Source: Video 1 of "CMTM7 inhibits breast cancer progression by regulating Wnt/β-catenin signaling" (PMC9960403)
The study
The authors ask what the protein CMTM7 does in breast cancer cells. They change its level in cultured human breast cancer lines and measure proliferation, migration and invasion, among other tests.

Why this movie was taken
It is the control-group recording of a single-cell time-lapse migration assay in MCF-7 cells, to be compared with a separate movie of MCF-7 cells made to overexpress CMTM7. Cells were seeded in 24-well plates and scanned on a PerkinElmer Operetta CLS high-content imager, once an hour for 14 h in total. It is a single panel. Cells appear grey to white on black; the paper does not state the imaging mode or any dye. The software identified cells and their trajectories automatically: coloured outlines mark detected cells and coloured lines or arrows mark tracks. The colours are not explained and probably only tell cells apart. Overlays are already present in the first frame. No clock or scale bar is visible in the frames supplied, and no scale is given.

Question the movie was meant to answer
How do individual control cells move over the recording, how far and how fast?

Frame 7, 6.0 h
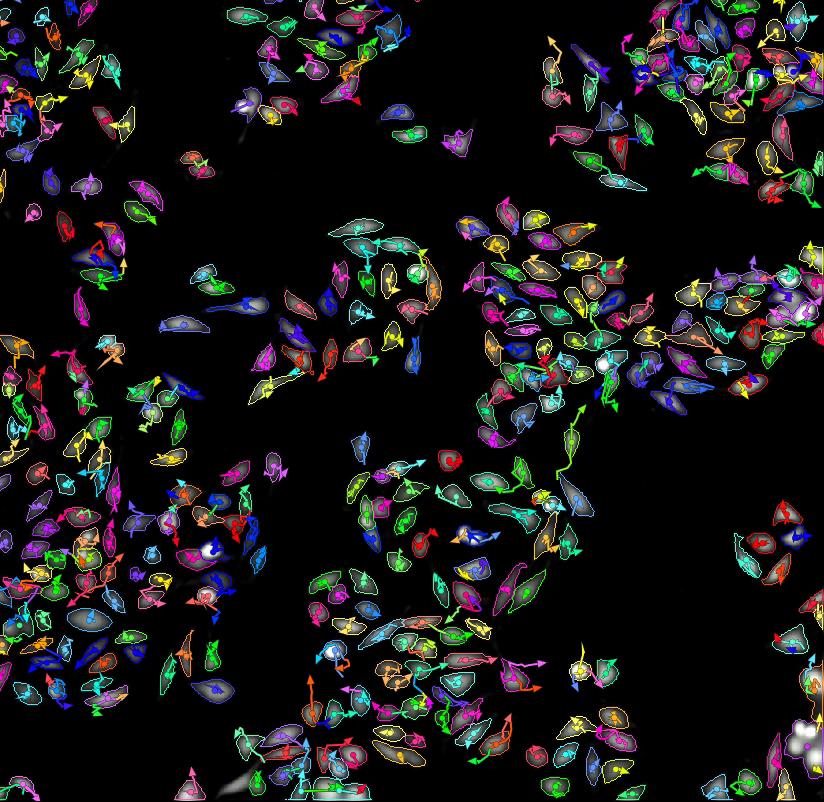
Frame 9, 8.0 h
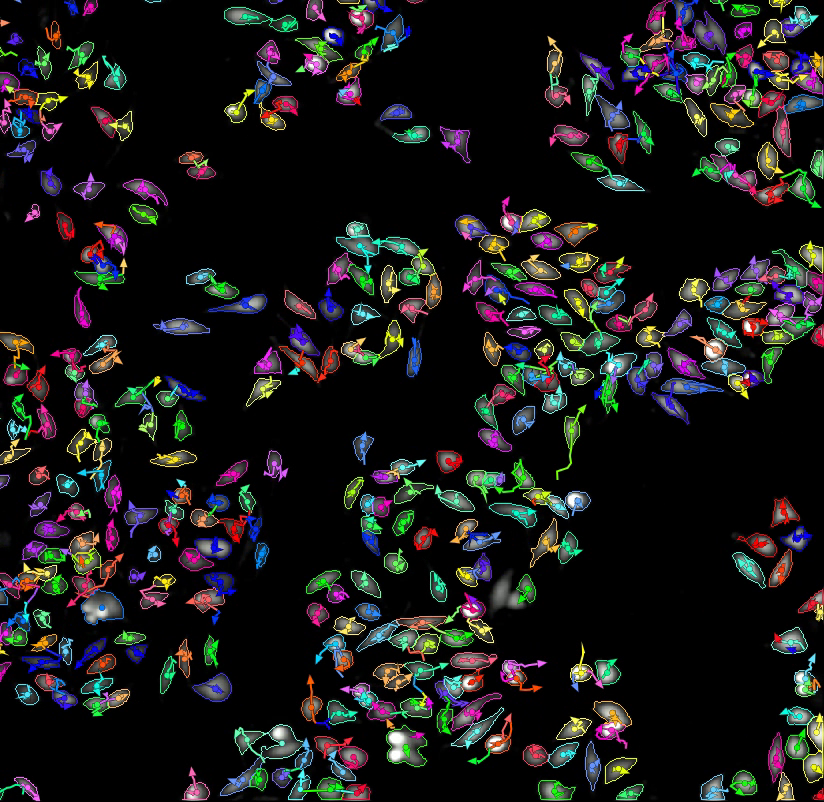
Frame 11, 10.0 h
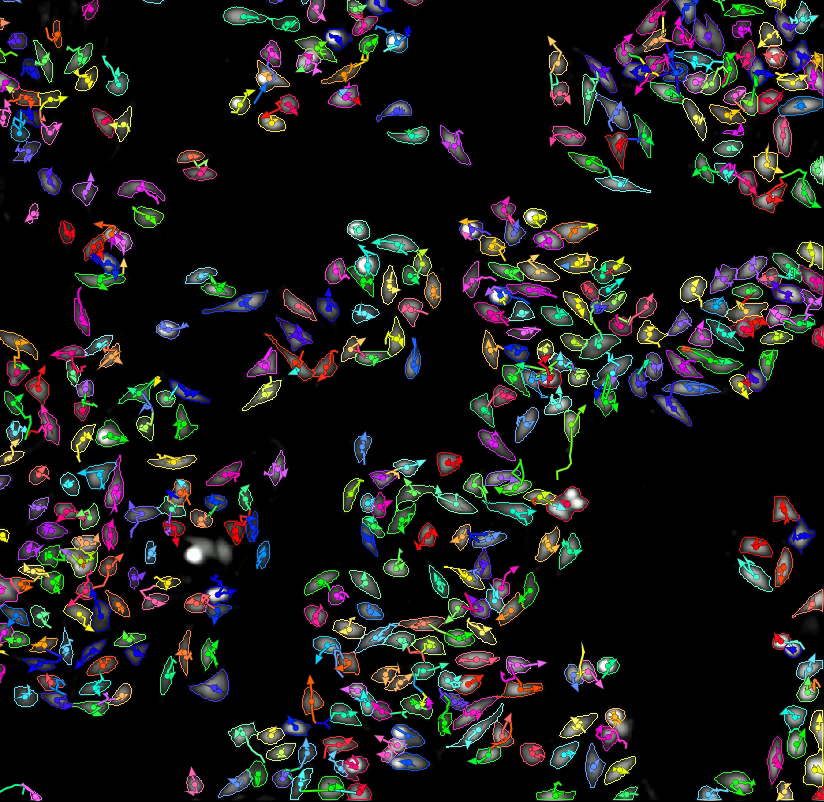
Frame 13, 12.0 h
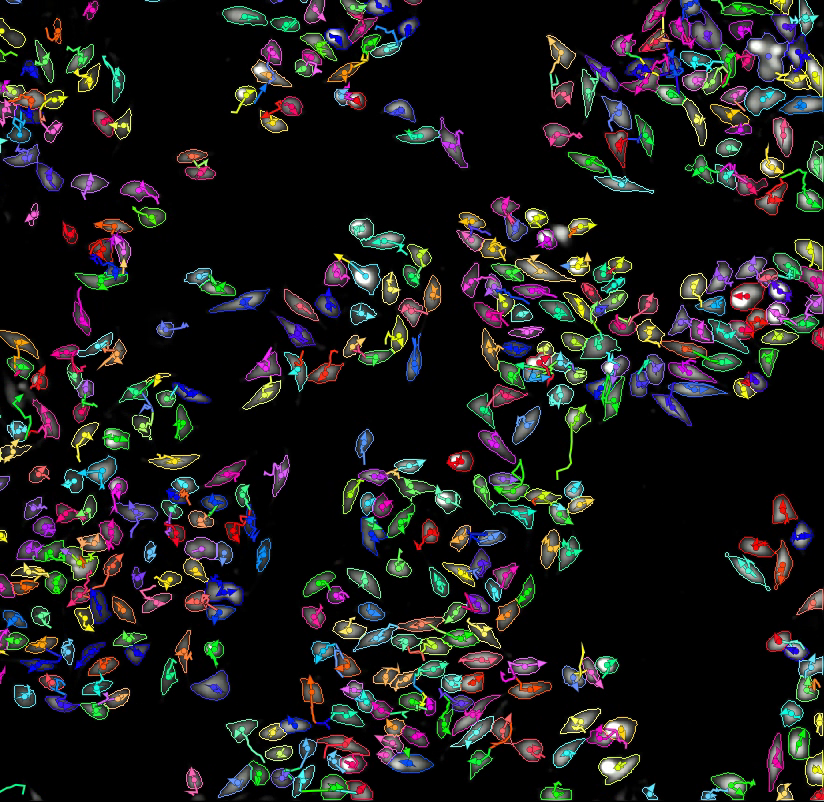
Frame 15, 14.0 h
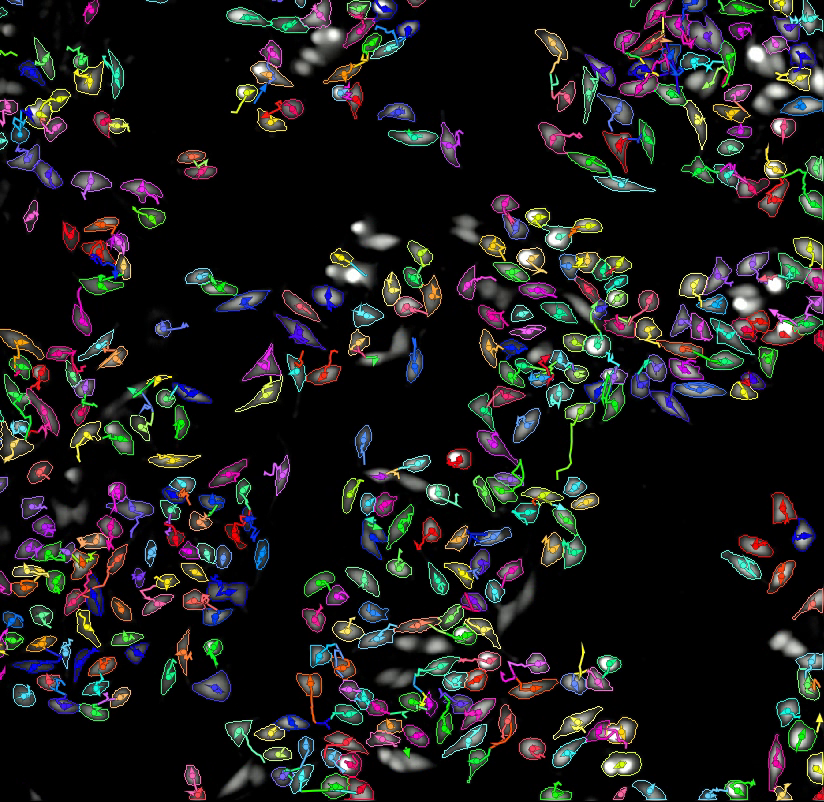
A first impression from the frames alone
Late-rounding cells stay round for hours without dividing, while early-rounding cells split in 1-2 h. Cells that round early usually become two flattened daughters within one or two scans. From about 7-8 h, many stay compact and single. One lower-island cell is spread at 6 h, round at 7 h and still compact and apparently single at 14 h. A bright cell right of the island stays compact from about 8-9 h to the end, while the isolated cell next to it completes a slow division at 9 h. Failure is therefore not uniform even within one small area. In other work, prolonged rounding can mean spindle-checkpoint delay, light or temperature stress, weak adhesion or early death. Which applies here is a guess. The notes report similar late bright bodies in the overexpression movie, which favours a shared culture or imaging cause over CMTM7.

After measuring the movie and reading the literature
Late-rounding control cells often fail to divide
In one control film of breast cancer cells, every clearly readable cell that rounded up in the first seven hours divided (37 of 37), but 8 of 22 that rounded up at eight to ten hours stayed round and single for at least four hours; why is not known.

What cannot be tested comes first: these images carry no DNA or death marker and there is one field per condition, so whether the stuck cells are in mitosis, and why, stays open.

A cell about to divide rounds up, brightens, and soon becomes two. In the first half of this control movie that happened in every readable case. I collected all rounding events with one rule, hid their times, gave each four hours of follow-up and scored them. Of cells rounding at 1-7 h, 37 of 37 divided (5 more unclear). Of cells rounding at 8-10 h, 8 of 22 stayed single (3 unclear; p = 0.00014). Counting all unclear cells as failures gives 5/42 v 11/25 (p = 0.006); also dropping two doubtful cells gives p = 0.024. I had met many of these cells before, so the masking is imperfect. An automatic count of long-lasting bright bodies agrees at two brightness levels but not at the strictest (p = 0.19).

Single cells show it. One beside the lower island rounds at 9 h and is still round and single at 14 h, next to a cell that divides at 9 h; two on the ring-like island do likewise. The first reader's lead example is wrong: that cell divided between 7 and 8 h and one daughter stayed compact.

The stuck cells are as bright and as large as dividing ones and mostly stay steady for hours, and completed divisions appear to become rare at the end. That favours stalled mitosis, but only just. Their signal rises less on rounding (p = 0.03), the few outline measurements point the same way, and one or two shrink, so stress rounding, detachment or early death is nearly as likely.

The reader proposed a cause shared between movies. None of the other four shows the same shift, and late cells clearly divide in the overexpression and MDA-MB-231 control movies. But control against overexpression is only 8/24 v 0/8 (p = 0.08), so even the contrast is unproved and nothing can be said about CMTM7.

The paper takes only mean migration speed from this assay. The nearest known result is that cells entering mitosis later in a strongly lit recording take longer over it. What is left is a modest new instance: an untreated, sparsely imaged control well in which about a third of readable late rounders fail to divide. A chromosome label, five-minute frames, replicate fields and wells imaged only at the end would settle it.

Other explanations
1. Non-mitotic rounding, detachment or early death, about 40%. For: one of the 8 shrinks and dims (164,329), another small late cell does the same (114,484), one appears to sit on a neighbour (362,256), one is probably a re-rounded daughter (352,762), and the smaller signal rise differs from dividers. Against: most stay steady for 4-6 h with no visible blebbing, and divisions seem to fall together. A mixture with arrest is likely and cannot be split at hourly frames.
2. Measurement artefact as the whole effect, about 10%. For: brightness drift, overlay cover, one scorer who knew many cells, and the automatic test fails at the highest threshold (p = 0.19). Against: equal 4 h follow-up, masked order, significance survives the worst-case coding (p = 0.024), and isolated cells show it directly.
3. Different cells rounding in turn at one place, under 5%: isolated cells are continuous from scan to scan.
4. Light, temperature or medium fault common to all wells (the first reader's choice): not supported, 0 of 4 other movies, though they may not share a plate or run. A local version is part of the main explanation.
5. CMTM7: untestable, one field each and p = 0.08.

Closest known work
Nearest: PMC10620154 (opened, passages read). RPE1 cells under high 488 nm light: the later a cell enters mitosis during the recording, the longer mitosis takes. Same: later entry, worse outcome within one film. Differs: strong fluorescence light every 3 min, labelled chromosomes, prolongation.
PMC12738901 (opened, passages read): light dose raises arrested round cells and lowers divisions; separates mitotic from stress rounding and warns that temperature and media can mimic it. Differs: deliberate dose.
PMC7847029 (opened, passages read): MCF-7 held as round mitotic cells by drugs. Differs: drug-induced.
PMC8718804 (search abstract only): motility of PC3 under blue light; mitotic delay not a sensitive readout.
Left as new: only that a sparse hourly recording of an untreated MCF-7 control well shows 8 of 22 late rounders failing to divide, unreported by its paper.

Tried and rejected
Open scoring with two hand-added late cells (0/39 v 8/24): replaced by the masked single-rule count. Cell mass from outlines: only 6 cells per group; its medians (1.02 v 1.77-fold) go against a mitotic reading and are reported, but it is too sparse to decide. Spatial clustering: non-dividers lie 24-161 px from the nearest late divider, no obvious separate zone. Whole-culture slowdown: mask turnover drifts from 0.36-0.41 to 0.32-0.34 after the first two intervals, no abrupt stop. Count of bright bodies (main 21 to 66, overexpression 16 to 76, MDA-MB-231 control 69 to 152): rejected as evidence, since it rises in all three, with crowding, brightness drift and unoutlined clumps. The first reader's shared-cause argument: rejected, many late bright bodies in the overexpression movie divide.

